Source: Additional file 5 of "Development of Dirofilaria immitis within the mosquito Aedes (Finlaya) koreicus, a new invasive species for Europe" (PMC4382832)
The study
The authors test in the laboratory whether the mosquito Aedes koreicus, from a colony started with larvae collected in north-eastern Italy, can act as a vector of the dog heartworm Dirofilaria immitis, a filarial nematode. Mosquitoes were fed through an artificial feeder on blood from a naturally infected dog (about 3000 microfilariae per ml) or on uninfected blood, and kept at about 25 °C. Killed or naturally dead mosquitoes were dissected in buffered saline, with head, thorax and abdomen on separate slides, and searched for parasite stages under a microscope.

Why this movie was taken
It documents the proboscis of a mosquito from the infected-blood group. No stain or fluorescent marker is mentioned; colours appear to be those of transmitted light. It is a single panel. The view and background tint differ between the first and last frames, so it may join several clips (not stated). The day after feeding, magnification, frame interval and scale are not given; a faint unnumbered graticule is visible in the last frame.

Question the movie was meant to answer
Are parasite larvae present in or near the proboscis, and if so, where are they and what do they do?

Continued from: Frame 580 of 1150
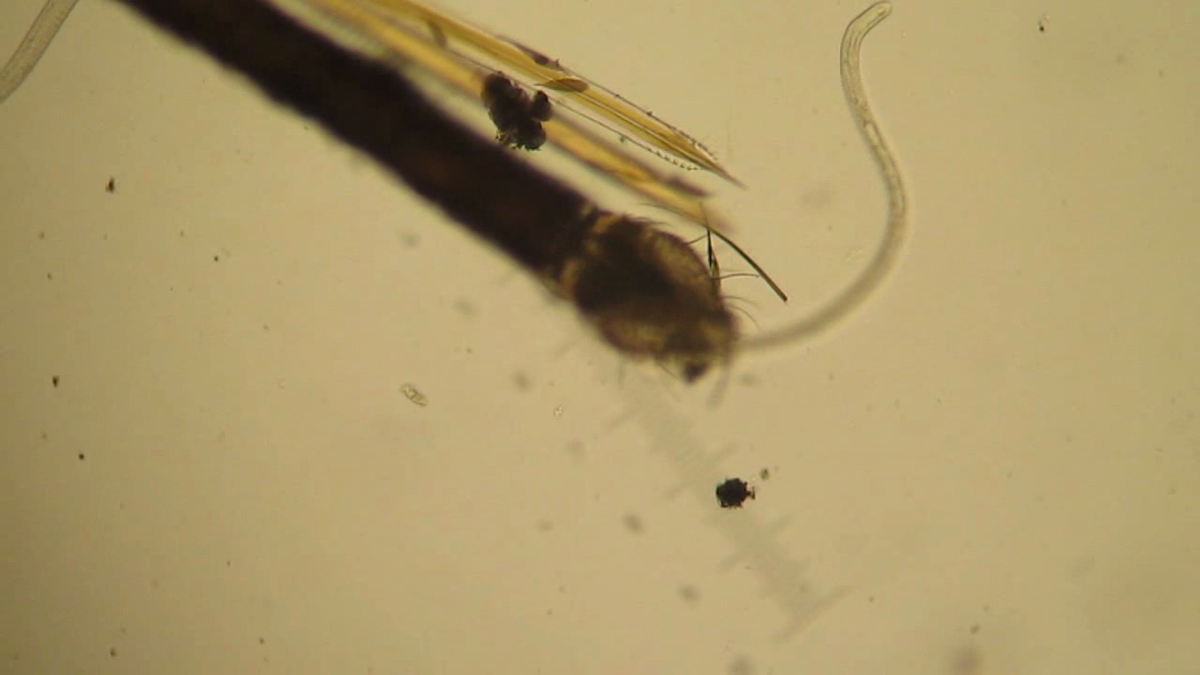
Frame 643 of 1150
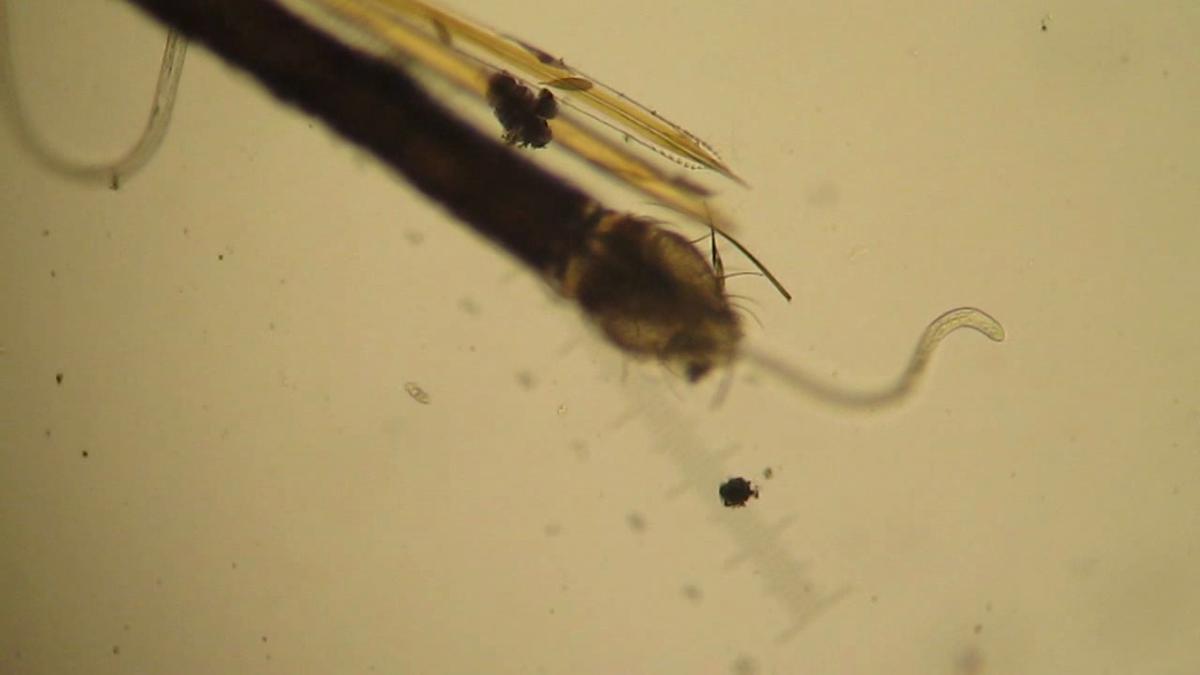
The labellar larva swings its body down from the stylet side until its free end lies almost level with its fixed point, still holding an S-bend. The swing is fastest early, rebounds briefly toward the stylets, then resumes more slowly as the outer part tightens into a hook. Its blunt free end stays in view, its granular contents resolved. Muscles on opposite sides are probably contracting at different levels along the body, with the labella as anchor.

The exposed length looks progressively shorter, from about 2.4 labellar lengths to about 1.8. The larva may be drawing partly back between the lobes, but the blurred base suggests that tilt out of the focal plane could account for much of this. Further emergence, at least, is not shown.

Beside the labium further back, the second strand bends into a deepening U, on a different course from the first worm. That supports a second living larva. Neither of its ends is in view during this stretch, so although one end was free earlier, whether it is wholly free remains unproven.

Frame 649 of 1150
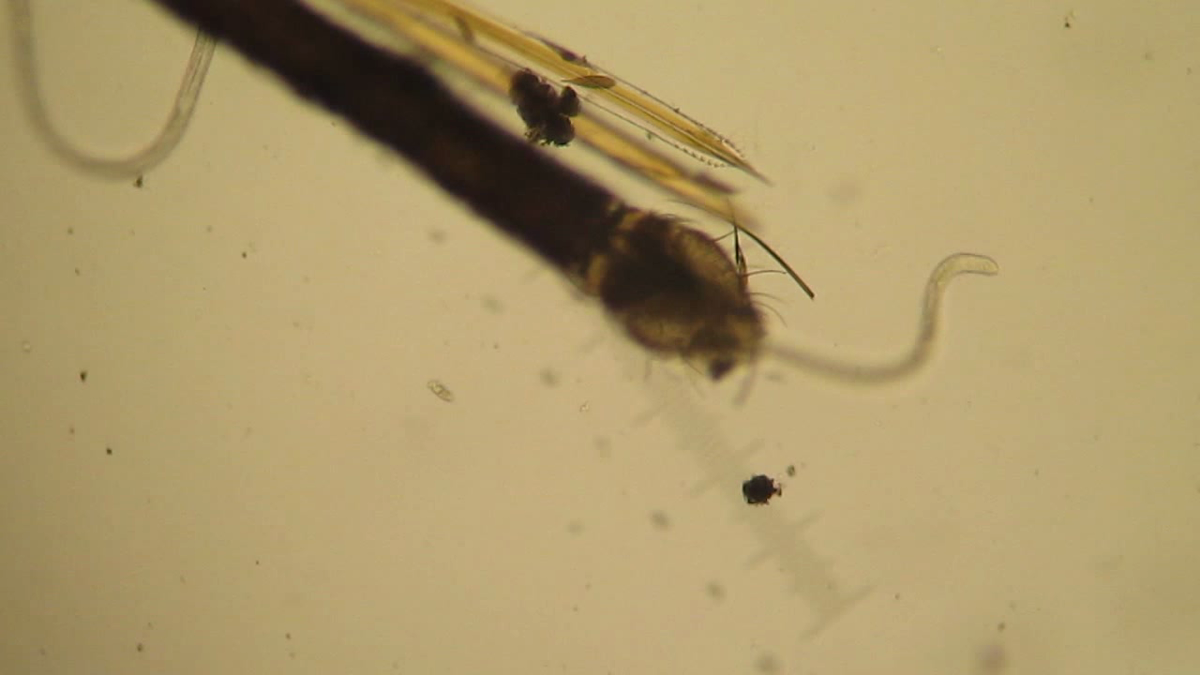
The labellar larva bends its exposed body back toward the stylet side, partly reversing the last swing. Its middle section now rises steeply from the shallow arc near the labella, and the outer hook opens a little, so the free end, which pointed back across the fluid, comes up almost level. Probably the muscles along the inner side of the middle bend shorten while those holding the hook ease, so the bend nearer the base deepens as the one nearer the tip relaxes.

Most of this change falls in one step, but the view also slides fastest then, so the recording may be skipping and I would not call it a flick. The labella, stylets and loose debris shift together, while the free end moves well beyond that shift, so the motion is the worm's own.

The exposed length stays a little under two labellar lengths, which shows neither further emergence nor continued withdrawal. The second strand essentially holds its U; this interval is too short to call it inactive.

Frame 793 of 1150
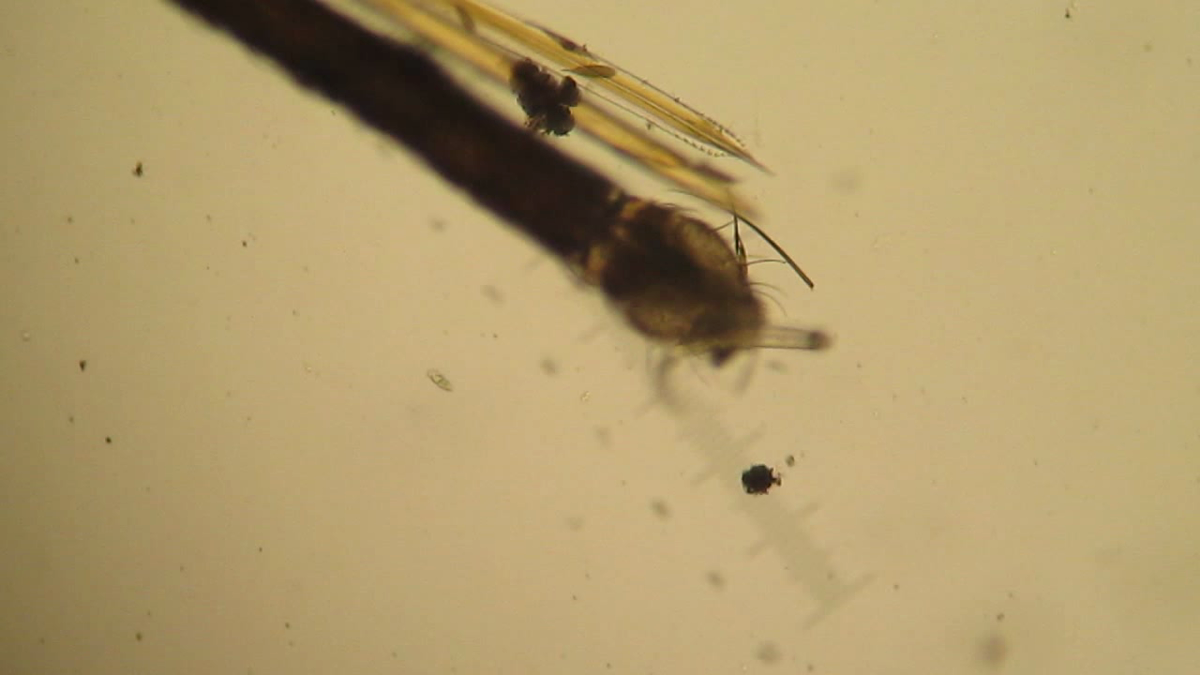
The labellar larva folds its exposed body into a hairpin and sends its free end back past the tip of the labella, which still anchor it. After a slow start the outer hook opens into a simple arc. The body then swings away from the stylets and doubles back, until the stub beyond the lobes is mostly the turn of the fold and a pale hooked portion shows on their far side. Muscles along the inner side probably shorten over a long stretch while the cuticle and internal pressure resist kinking. The dark spot at the turn is probably the body seen nearly end-on, so the fold runs partly through depth.

The short stub is therefore not evidence of withdrawal, because much of the body lies folded behind it. Neither escape nor retreat is shown.

The second strand flattens its U, curves again, and leaves view. While it is curved, a pale free end slides in from further out, crosses it, turns up as a dark, blunt tip, probably tilted toward the viewer, and withdraws. It may be the strand's own other end or a third larva. Either way its independent course supports at least a second living larva.

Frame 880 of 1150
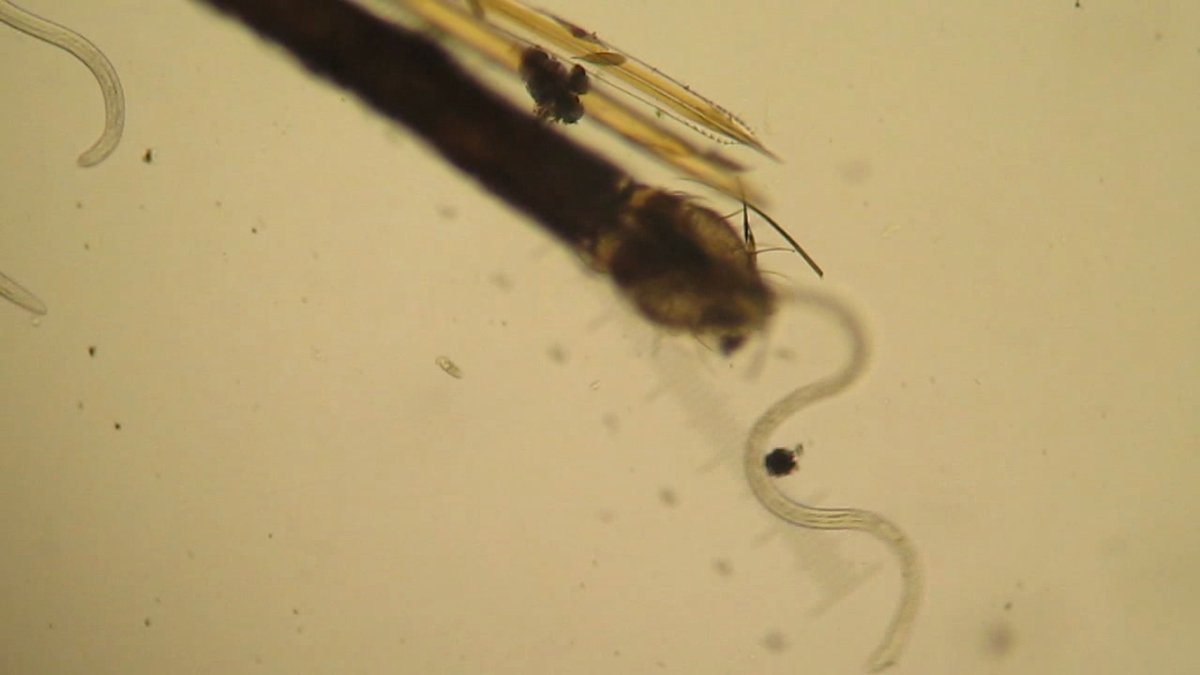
The labellar larva unfolds from its hairpin and sweeps its full exposed body to the opposite side, still anchored at the tip of the labella. The fold first opens slowly, then the outer body reaches back beside the labium. It swings out in two quick steps, separated by a near-pause, and ends in a serpentine trail of three alternating bends. Dorsal and ventral muscles probably contract in alternation along the pressurised body, with no tube wall to limit the bends.

With the body laid out flat, the exposed part measures about three labellar lengths or slightly more. The shortening I saw earlier was therefore probably tilt rather than lasting retreat, though re-emergence after partial withdrawal is possible. Clear further emergence is not shown.

Away from the labium, a blunt worm end enters, followed by a more tapered one. These belong to one looped larva or to two, and they confirm at least one living larva besides the labellar one. Whether either is the earlier second strand is unknown.

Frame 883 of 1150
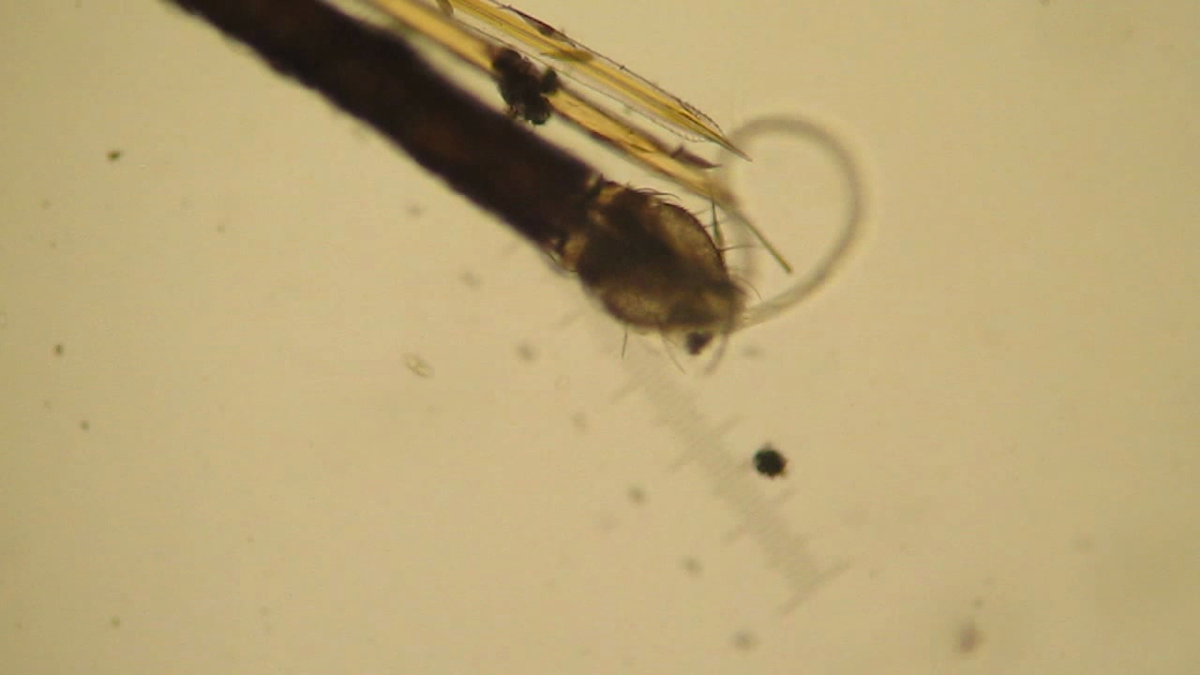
The recording breaks here, and when it resumes a larva at the labellar tip lies on the stylet side in one wide, nearly closed loop. How it got there from the three alternating bends was not recorded, so I cannot call this a throw, a flick or one contraction. Within a single step the focus moves onto the labella and their hairs, the larval ends on the other side of the labium vanish, and a loose dark particle has shifted relative to the mouthparts. The labella sit unchanged, so this is probably the same preparation and the same worm after a gap of unknown length.

A single curve over most of the body is what contraction of the muscles along one side would hold, against internal pressure and an elastic cuticle.

Both limbs of the loop reach the lobes: one crosses close to their tip, the other runs blurred behind the stylet points. Which of them is held and which carries the free end cannot be told, so the picture neither strengthens nor weakens the case for a gripped base. The visible loop spans roughly two and a half labellar lengths, with part of the body hidden, so emergence or withdrawal during the gap cannot be judged. How the other larva or larvae left is likewise unseen.

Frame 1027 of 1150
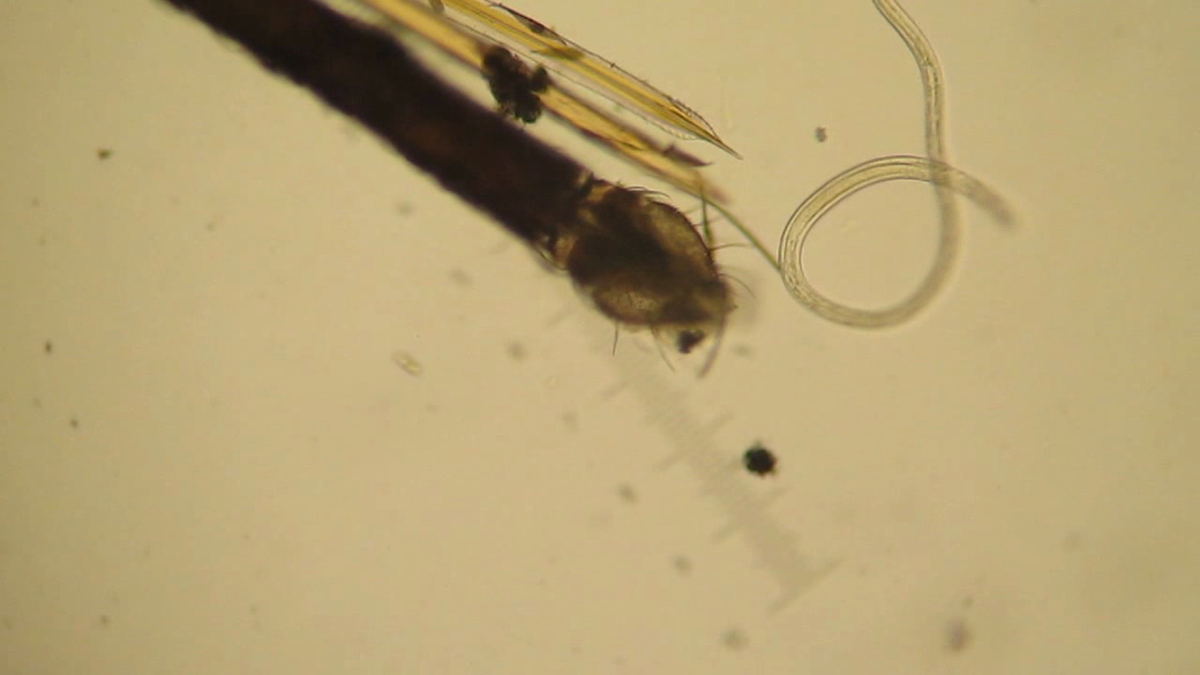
The larva frees itself from the labella and becomes a loose worm in the fluid, the first clear release in this movie. Its blunt free end first lifts away from the labellar tip and swings outward, opening the loop into a long S. The exposed length reads about 4.1 labellar lengths, then 4.3, then 4.7, against a little over three before the break in the recording, so more of the body was probably sliding out of the lobes, although tilt may add to the change. By then almost the whole worm is outside, and within a few frames the held end lifts off the tip, around frame 948. It curls up beside the stylet points, crosses the worm's own body and widens into a round loop, while the other end passes out of view.

The muscles that swung the anchored body probably also worked it free, though loss of surface adhesion cannot be excluded. In a bite, such release would leave the larva on the skin; here it occurs in dissection fluid.

A second larva writhes on the labium's other side, present at the same time as the first, then leaves view. Soon after the release a blurred dark bulge begins to grow at the bare labellar tip. It may be another worm starting out, but it is too far out of focus to call.

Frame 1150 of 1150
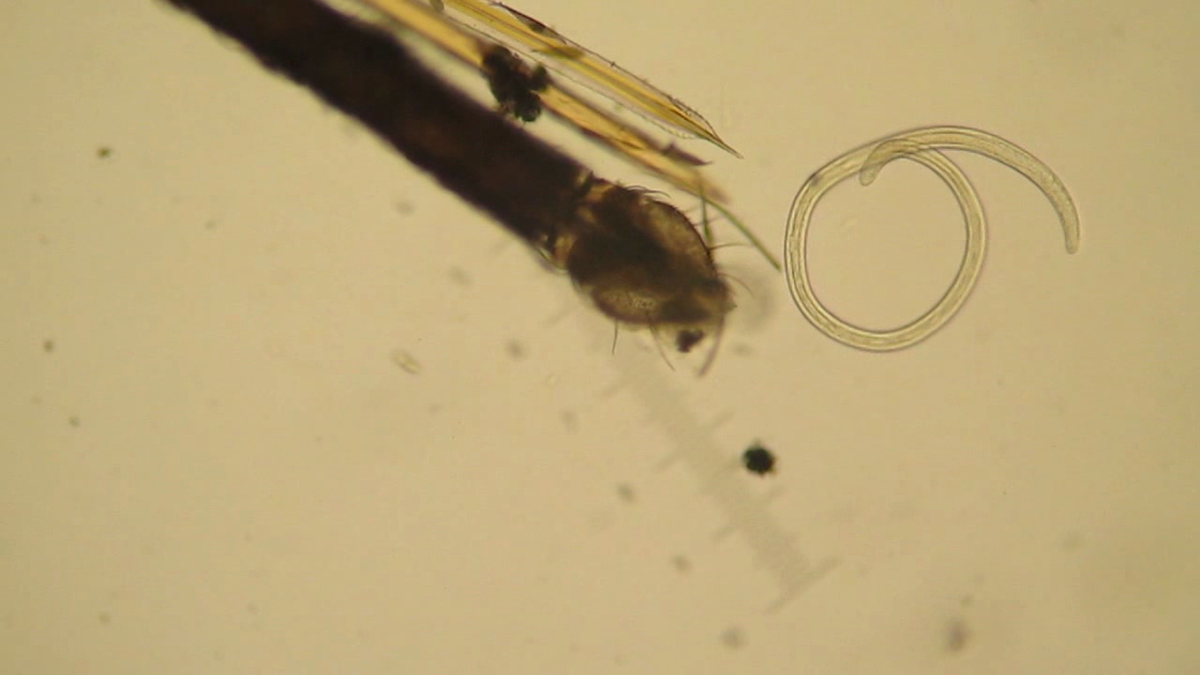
The freed larva coils and uncoils in the fluid, with both ends now visible and neither attached to the labella, while something else keeps growing out at the tip it left. The worm first straightens one end outward while drawing the other into view. Its body then winds into a progressively tighter ring with that second end tucked inside, and finally the ring widens as the outer end swings down. Longitudinal muscles along one side probably stay shortened through the ring while the outer part bends separately. The larva stays near the stylet points, probably because unconfined fluid gives its bends little purchase for travel.

Its whole body can now be followed: nearly five labellar lengths, and roughly 40 times as long as wide. That slenderness fits an L3, about 1020 by 29 µm for *D. immitis* in another *Aedes* at the same stage, and not the sausage stage of about 220 by 25 µm (PMC5319011). Species and infectivity are not tested here.

The blurred bulge at the labellar tip darkens further and its rounded margin creeps outward, while the lobes and hairs stay as sharp as before, so it is not a change of focus. It is most likely a loop of another larva being pushed out between the lobes, out of the focal plane; protruding tissue or escaping fluid cannot be excluded. No end is seen and nothing detaches by the last frame.

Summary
In known vectors, *D. immitis* L3 travel through the haemocoel into the labium and break out near its tip during a bite, onto the skin. In frames 1–226, shifting bright lines inside the closed labium probably mark one or more larvae bending, confined by the tube; no worm end is seen. The scene then cuts to a labellar tip, possibly from another mosquito. From about 229 to 881, a living larva bends freely outside while its base stays at the labella, probably gripped there. Opposing longitudinal muscles working against internal pressure produce S-bends and a hairpin (793), with about three labellar lengths exposed when the body lies flat and no clear net emergence. Shorter readings were probably mostly tilt. The recording breaks between 881 and 883. After it, the exposed length reads 4.1 and then 4.7 labellar lengths, and around frame 948 the held end comes free. By 1150 the worm coils near the stylets, both ends visible, nearly five labellar lengths long. From about 975 to the end a blurred bulge grows at the vacated labellar tip, most likely another larva emerging out of focus. At least one other larva appears at times between 525 and 1000 on the labium's other side. Breaks in the recording make speeds unreliable.

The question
Yes: living larvae are present at the proboscis. The movie answers this clearly for the labellar tip and surrounding fluid, but only partly for the inside of the labium. Frames 373–881 show a larva anchored at the labella and sweeping its body; it is released around 948, and 1150 shows it whole. A second larva is best supported around 560–650, 860–881 and 900–1000, when its ends or loops are visible together with the first worm. Frames 1–226 suggest movement within the sheath, without a resolved worm. The slender form fits L3, but the movie does not establish species, stage or infectivity. Nor does it show how the first larvae left the sheath, or transmission to a host, because dissection may have opened an exit.

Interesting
1. The larva pivots for hundreds of frames at the labellar tip, then comes loose just when almost its whole length is outside. The lobes may grip it at a narrow exit, so that body bending helps pull it out. I am moderately sure of the anchoring and unsure of its cause; adhesion is possible. Focal stacks or electron microscopy of larvae fixed mid-exit, with head and tail identified, could test this.

2. A larva comes free with no host present. That fits work in *Ae. aegypti*, where warming intact infected mosquitoes to 37 °C in buffer is enough for *D. immitis* L3 to emerge, and L3 also crawl from dissected heads (PMC7789620). Here lamp warmth, saline or dissection may have been the trigger; the release is fairly certain, its trigger unknown. Intact infected *Ae. koreicus* could be compared during feeding, with warmth alone and at rest.

3. As one larva leaves, a bulge begins to grow at the same spot, within some 30 frames of the release. If it is a second larva, worms may queue in the labium and use one opening in turn, the first having cleared the way. This is speculative, because the bulge stays out of focus and could be tissue or fluid. Longer recordings focused on the tip, with the labium cleared to show what waits inside, would test it.

